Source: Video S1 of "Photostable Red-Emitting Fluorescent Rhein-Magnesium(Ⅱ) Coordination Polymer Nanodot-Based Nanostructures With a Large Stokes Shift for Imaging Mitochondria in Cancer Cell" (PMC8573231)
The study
The authors make silica-coated rhein-magnesium(II) nanodots carrying triphenylphosphine, a group meant to direct them to mitochondria, and test them as a fluorescent probe in live cultured mouse cells.

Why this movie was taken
It belongs to the photostability test. Live cells were incubated with the nanoprobe (200 µg/ml), washed, then stained with the commercial dye MitoTracker Green. Red is the nanoprobe (excited at 561 nm); green is MitoTracker Green (excited at 488 nm). The single panel appears to be the merge of both channels. The text cites the movie for Neuro-2a mouse neuroblastoma cells, but the methods describe this test in BV2 mouse microglia, so the cell line is not fully certain. Cells were under continuous laser irradiation (561 nm stated) on a confocal microscope for about 1 h. There are 11 frames; no clock is printed and the frame interval is not given. Scale bar 11 µm.

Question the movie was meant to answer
How does the fluorescence of each probe, red and green, behave in cells during prolonged laser irradiation?

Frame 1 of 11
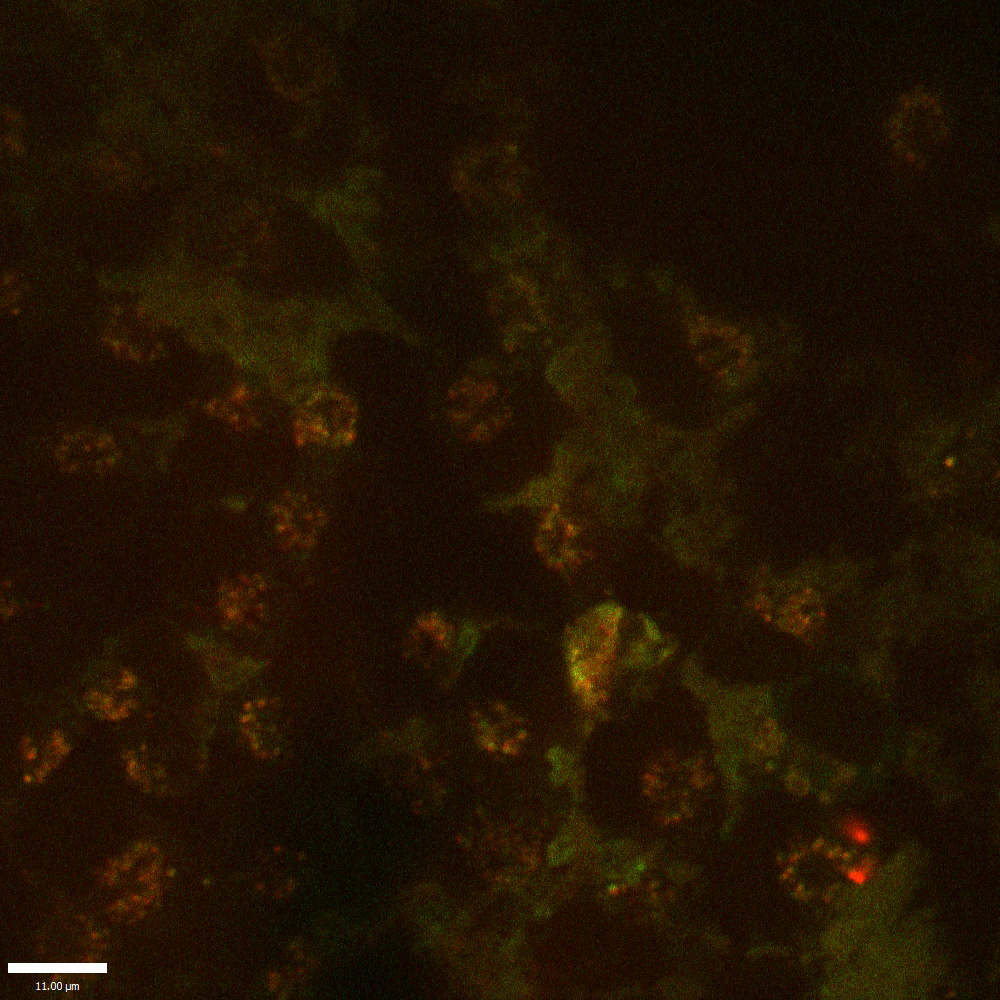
Living mouse cells, either neuroblastoma or microglia, are carrying two mitochondrial stains. Healthy mitochondria pump protons outward, leaving the matrix strongly negative. The lipophilic triphenylphosphonium groups on the nanoprobe should draw it toward that charge, although particles usually enter by endocytosis and must escape endosomes first. MitoTracker Green also accumulates in mitochondria and, as known from other work, reacts with protein thiols there [PMC12213397]. Prolonged laser light tests both fluorophores, because excited dye can react with oxygen and bleach, and the reactive oxygen formed can depolarise or fragment mitochondria.

At the start, many cells hold both signals in short, dotted clusters about 5–8 µm wide. Some ring a hollow only 3–4 µm across, small for a nucleus, and several lie in or against larger, weakly stained round spaces up to about 15 µm wide, so they are probably organelles gathered beside the nucleus or over one face of a rounded cell. Their mixed signal fits shared mitochondrial staining, but the merge cannot exclude nanoprobe in nearby endosomes or spectral bleed-through. Other cell bodies and processes are diffusely stained, richer in MitoTracker than the clusters but also carrying nanoprobe-channel signal, roughly half as strong as in the clusters; this may be nonspecific dye or autofluorescence. One compact cell labels strongly with both. Two intense nanoprobe-only deposits beside one ring are probably particle aggregates. This frame is the baseline for judging loss.

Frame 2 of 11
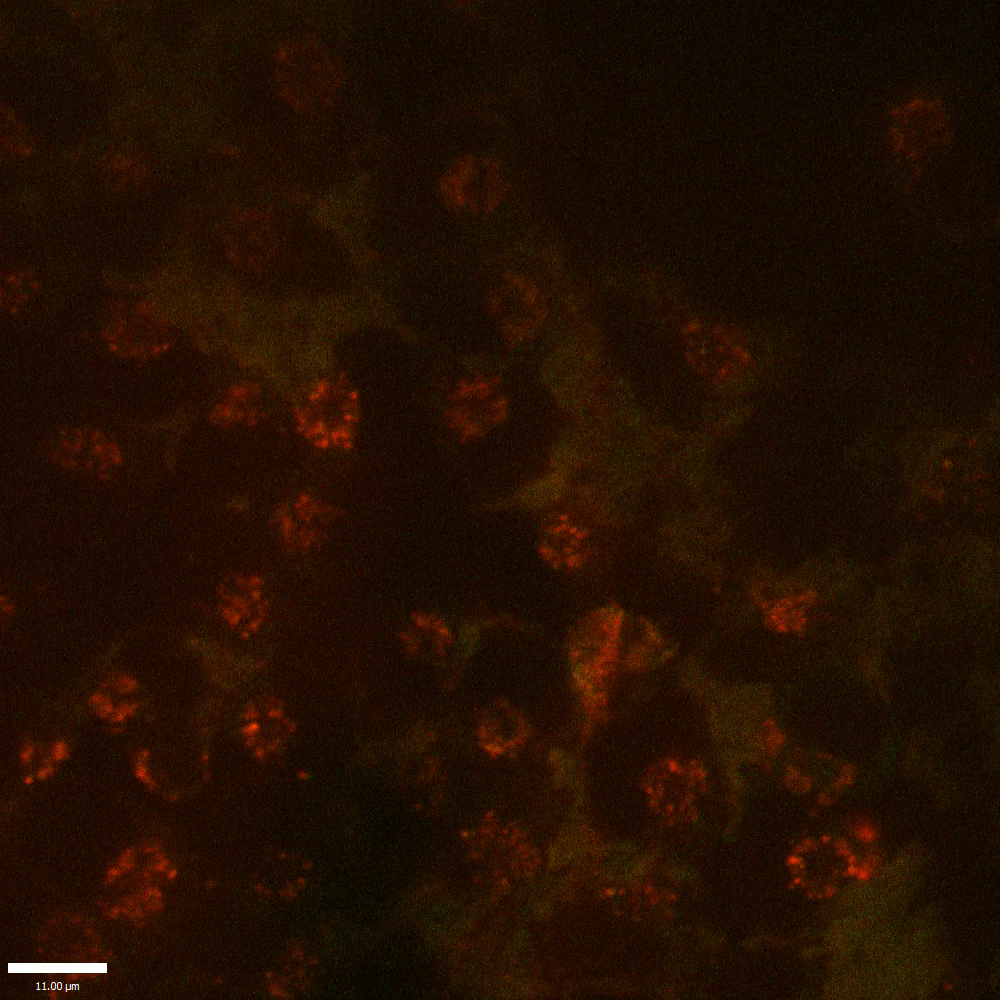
MitoTracker Green is losing its fluorescence quickly while the nanoprobe keeps its own. Within one interval the dotted clusters and the compact, strongly stained cell lose most of their MitoTracker signal, and the diffuse stain in cell bodies also weakens. Loss in both places favours photobleaching, although light-induced depolarisation could also release some dye from mitochondria.

The nanoprobe persists in the same clusters and looks brighter in many. Bleaching cannot explain a gain; a focus shift, probe redistribution or relief from self-quenching might. Because the two signals part ways, bleed-through alone probably did not create the mixed signal noted earlier, though this still does not prove that both dyes occupy the same organelle.

The dots have rearranged within clusters, and one cluster has opened into a crescent, which fits organelle movement plus some focal drift. The two nanoprobe-only deposits look weaker, perhaps from drift or dispersal. Most clusters keep their position and granular form, with no obvious widespread collapse.

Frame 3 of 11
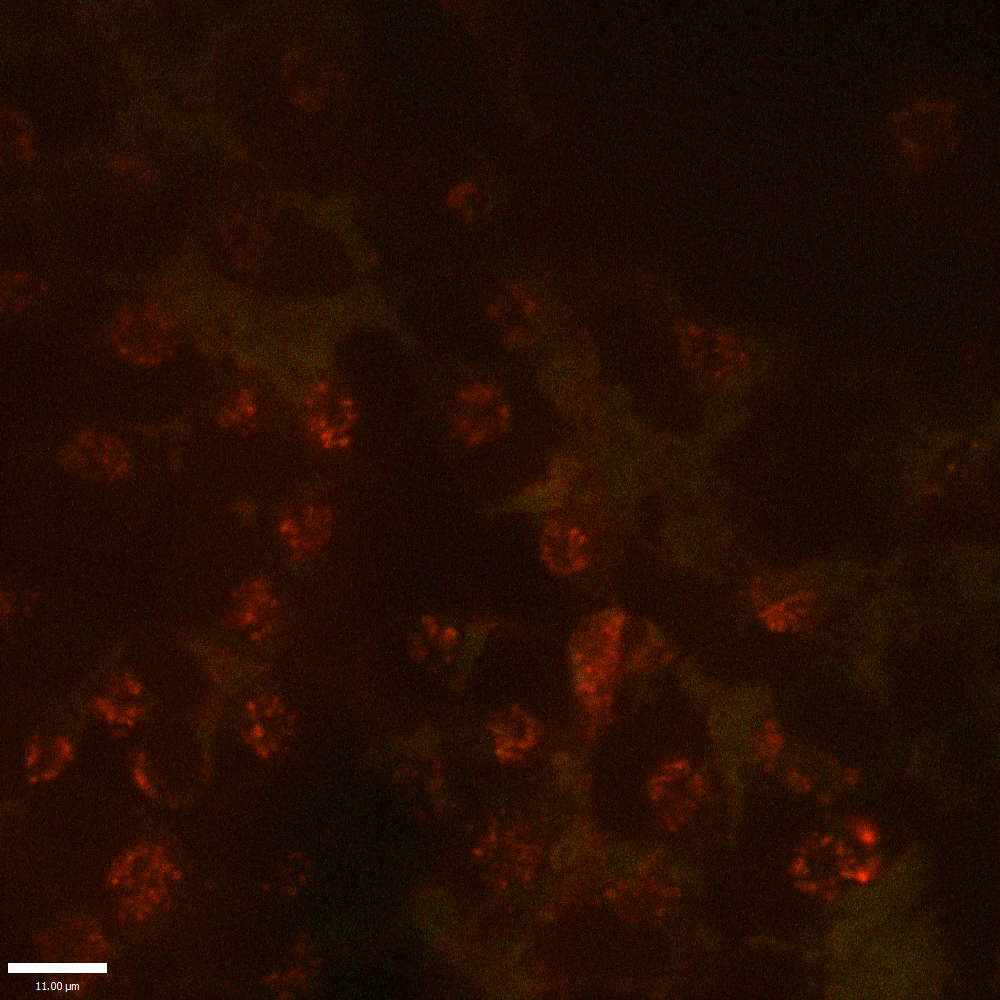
The nanoprobe gives back part of its gain: most clusters lose roughly a tenth of their signal, while the compact cell holds steady. Many granules are also less crisp, so a focus change probably shares the blame with any early bleaching. MitoTracker Green loses some of what remained in the compact cell and its neighbour, whose mixed signal is now mostly nanoprobe. That drop is smaller than in the first interval, as expected if most of the bleachable dye has already gone. The diffuse MitoTracker stain in cell bodies and processes also slips a little further, so this pool is fading more slowly than the clustered one; some of it may be autofluorescence or nonspecifically bound dye.

Granules are still rearranging within the clusters. The clusters have shifted by about 0.7 µm on average, mostly in one shared direction, while the compact cell and most diffuse bodies moved only about 0.2–0.4 µm. Stage drift alone cannot explain the difference, so loosely attached cells are probably being carried, or the section is cutting tilted structures at a new level. One cluster has shrunk to a small cap, more likely by leaving the focal plane than by bleaching, since its neighbours keep most of their signal.

Both nanoprobe-only deposits are bright again, so their earlier weakening was probably a focus change rather than dispersal.

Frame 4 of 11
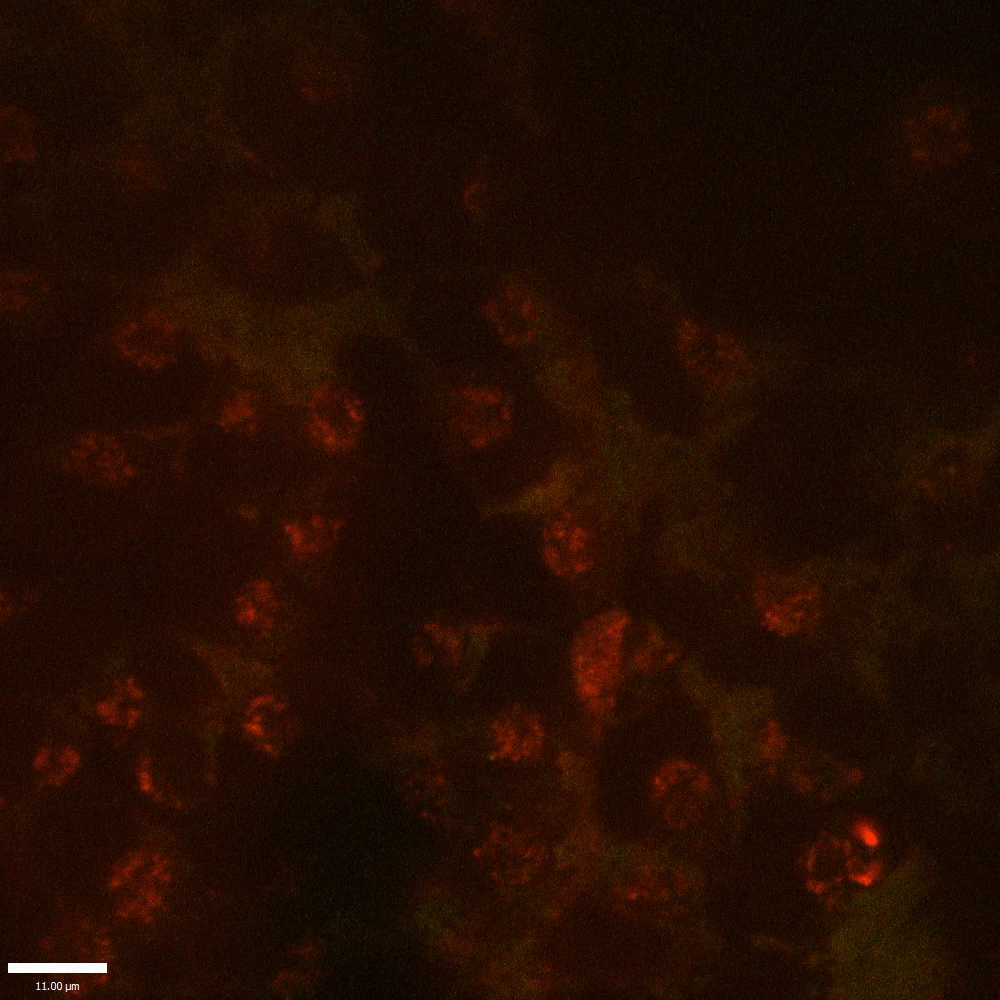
The nanoprobe weakens again in many clusters, continuing the loss that began in the last interval, while MitoTracker Green changes little. This dimming may not be bleaching: the compact cell stays about as bright and the large nanoprobe-only deposit brightens. Many granules have also blurred, so a focus change probably contributes. Probe in small organelles could still be bleaching faster than probe in dense aggregates.

The clusters remain granular but are being sectioned differently. One that was a ring now looks filled, while others have gained a clearer dark centre, as expected if the probe-bearing organelles form a shell that turns or shifts through the focal plane. Many clusters have moved a further 0.5 µm or so in the same shared direction, a few by about 1 µm, while the diffuse cell bodies and compact cell moved less. Shared movement points more to passive displacement of loosely attached cells than to independent organelle transport, though granules also rearrange locally. No widespread collapse or release of the probe is evident.

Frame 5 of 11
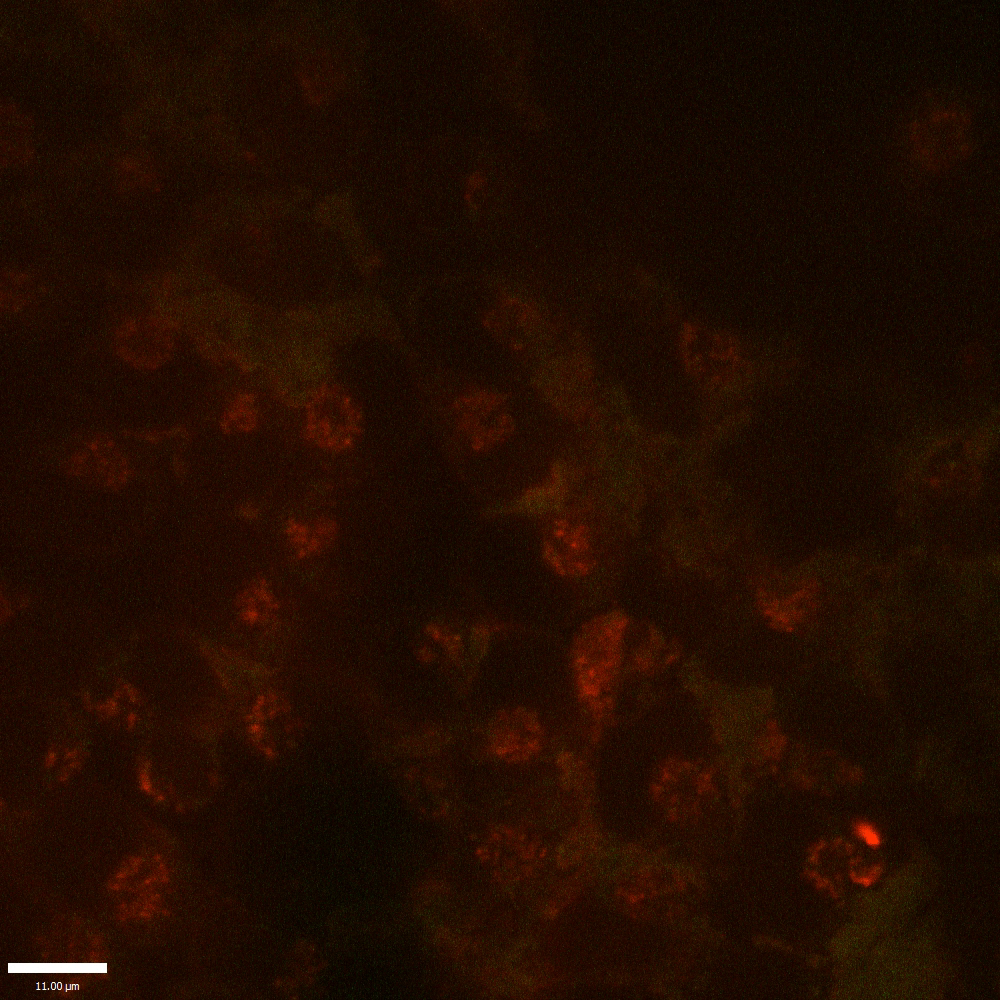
The nanoprobe continues a slow, uneven decline, and the weak diffuse MitoTracker Green stain slips by about a tenth. Several clusters dim, and the compact cell, which had held steady, is slightly weaker. Because that cell keeps its outline and position, slow photobleaching becomes more plausible than in the last interval. Focus still contributes, since some dimmer clusters have blurred from rings into discs while other clusters keep bright, distinct granules. The large nanoprobe-only deposit stays intense, perhaps because densely packed dye bleaches slowly, although its displayed signal is saturated and could hide some loss.

The probe-bearing organelles keep rearranging or being cut at a new level. One compact cluster now appears as separate granules. The crescent stays open, and a faint rim begins to close around its dark space. Faint outlines are also emerging around other smooth, weakly stained round profiles, probably rounded cells or large nuclei coming into section. Most clusters stay nearly in place, so the earlier shared shift has not continued strongly. The probe remains in granules and the dark round interiors do not brighten, so widespread release is not evident, although this does not show that the mitochondria remain polarised.

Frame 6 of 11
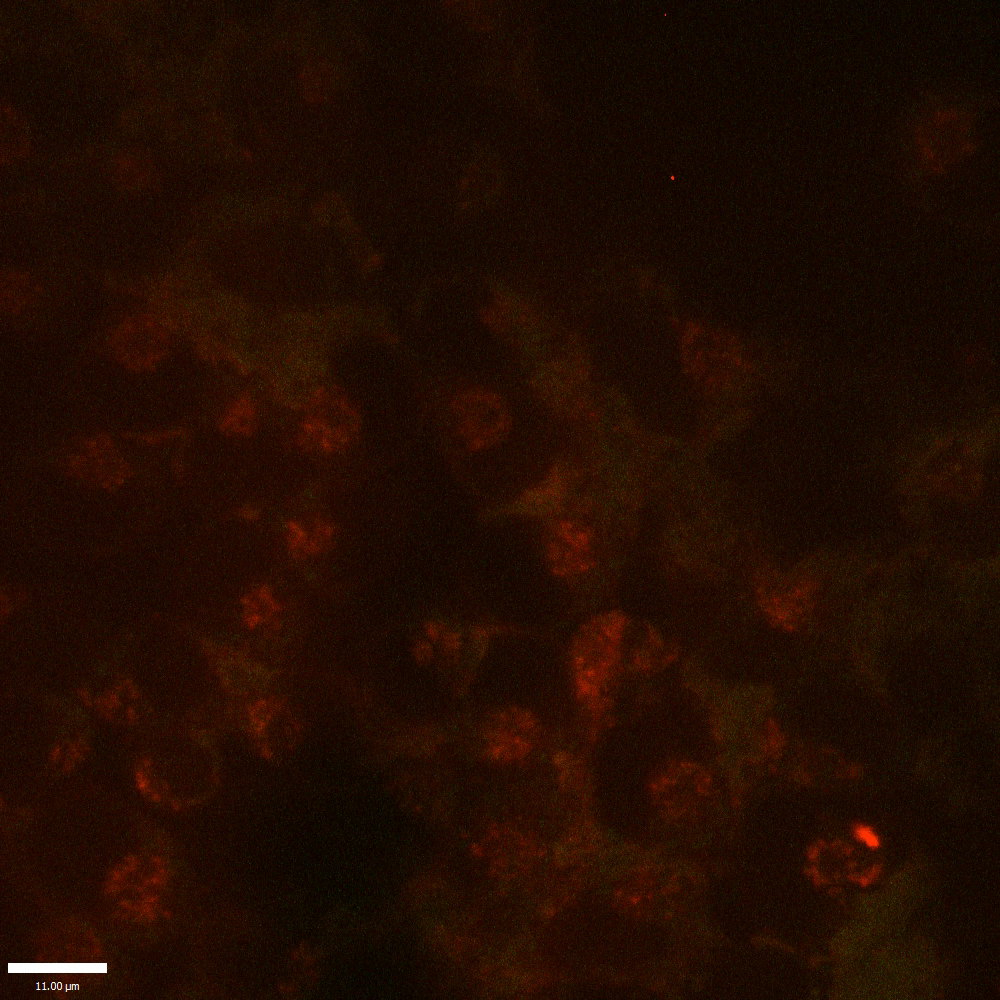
The nanoprobe keeps fading slowly and unevenly, while the residual MitoTracker Green haze is nearly unchanged. Several clusters are dimmer with softer granules, so focus still contributes. The compact cell changes little, so this interval adds only weak support for the slow bleaching suggested earlier. The large nanoprobe-only deposit stays intense, but the smaller one has weakened and now looks like part of the neighbouring ring. Having already dimmed and recovered once, it is probably shifting through the focal plane.

The probe-bearing organelles still lie around cleared centres. The crescent's rim is easier to follow around a dark space about 10 µm wide, and a central cluster shows a clearer hollow. The crescent itself brightens while most clusters dim, which bleaching cannot do. All this fits organelle shells being cut at a slightly different level, though organelles may also have moved. The probe remains clustered without clear spread into the dark interiors, so there is still no sign of widespread release, but its localisation alone cannot show whether the mitochondria remain polarised.

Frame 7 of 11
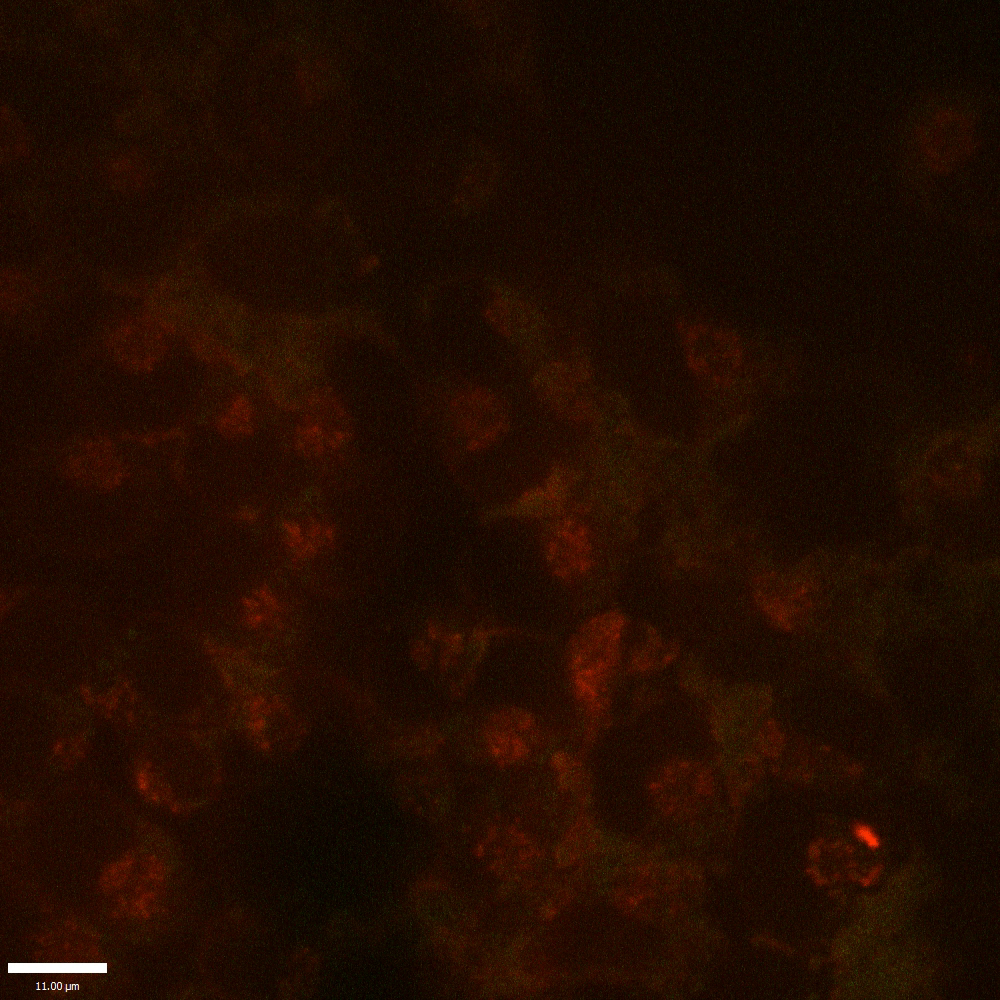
The nanoprobe stays in its granular clusters and loses only a few per cent more signal, while the faint MitoTracker Green haze shows little further loss. The compact cell and the large nanoprobe-only deposit stay about as bright, so this interval adds little evidence for bleaching. The smaller deposit keeps dimming beside its ring.

The main change is in which part of each cell and organelle shell is visible. The central cluster loses its clear hollow, while two clusters elsewhere become more distinct rings. The crescent and its rim persist, now as a nearly closed outline around the dark space, and more of the smooth round profiles, about 10–15 µm wide, gain thin outlines. Beside one broad diffuse cell body, the granules that once overlay such a profile have gone and left it smooth. A focal plane drifting through rounded cells would explain these changes together; swelling of light-damaged cells is possible but less needed, because the crescent's dark space keeps its width. The probe shows no obvious spread into the dark interiors, so its retention continues, without revealing whether membrane potential does.

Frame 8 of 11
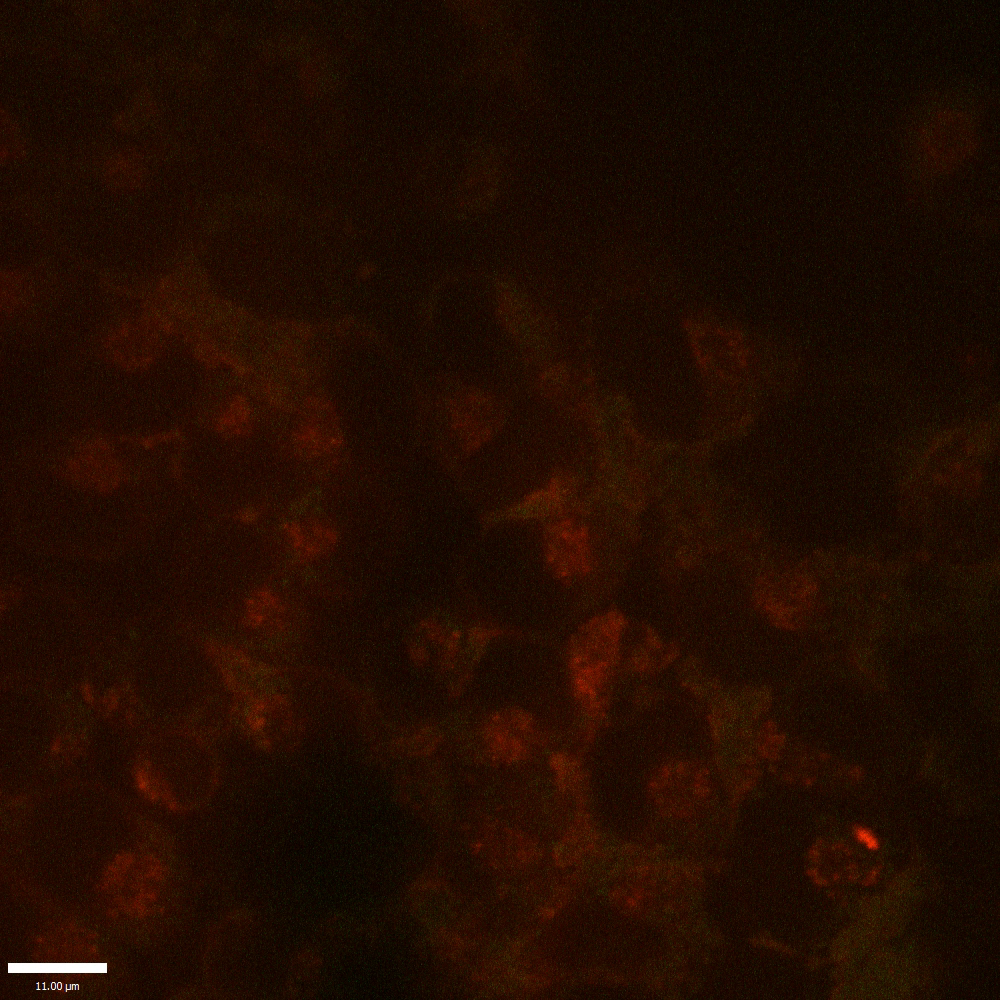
The nanoprobe fades a little further in many clusters but remains granular, while the MitoTracker Green haze in the diffuse cell bodies drops by roughly a sixth. Those same bodies keep their nanoprobe-channel signal, so loss of focus cannot easily explain the MitoTracker drop, and continued bleaching fits better. The compact cell holds nearly the same nanoprobe signal and outline. The large nanoprobe-only deposit looks slightly slimmer and less intense, which could be bleaching or focus.

The organelle shells are again cut differently. The crescent brightens and its rim stays visible around the dark space, supporting a persistent shell. One outlying ring blurs into a disc, and another loses some of its granular detail. The central cluster changes from round to roughly triangular, and the smooth, weakly stained profile beside it begins to show a curved edge. Such local differences could mean that some organelles or cells also moved, but a gradual focus drift through rounded cells remains the simpler account. No general spread of probe into the dark interiors is evident.

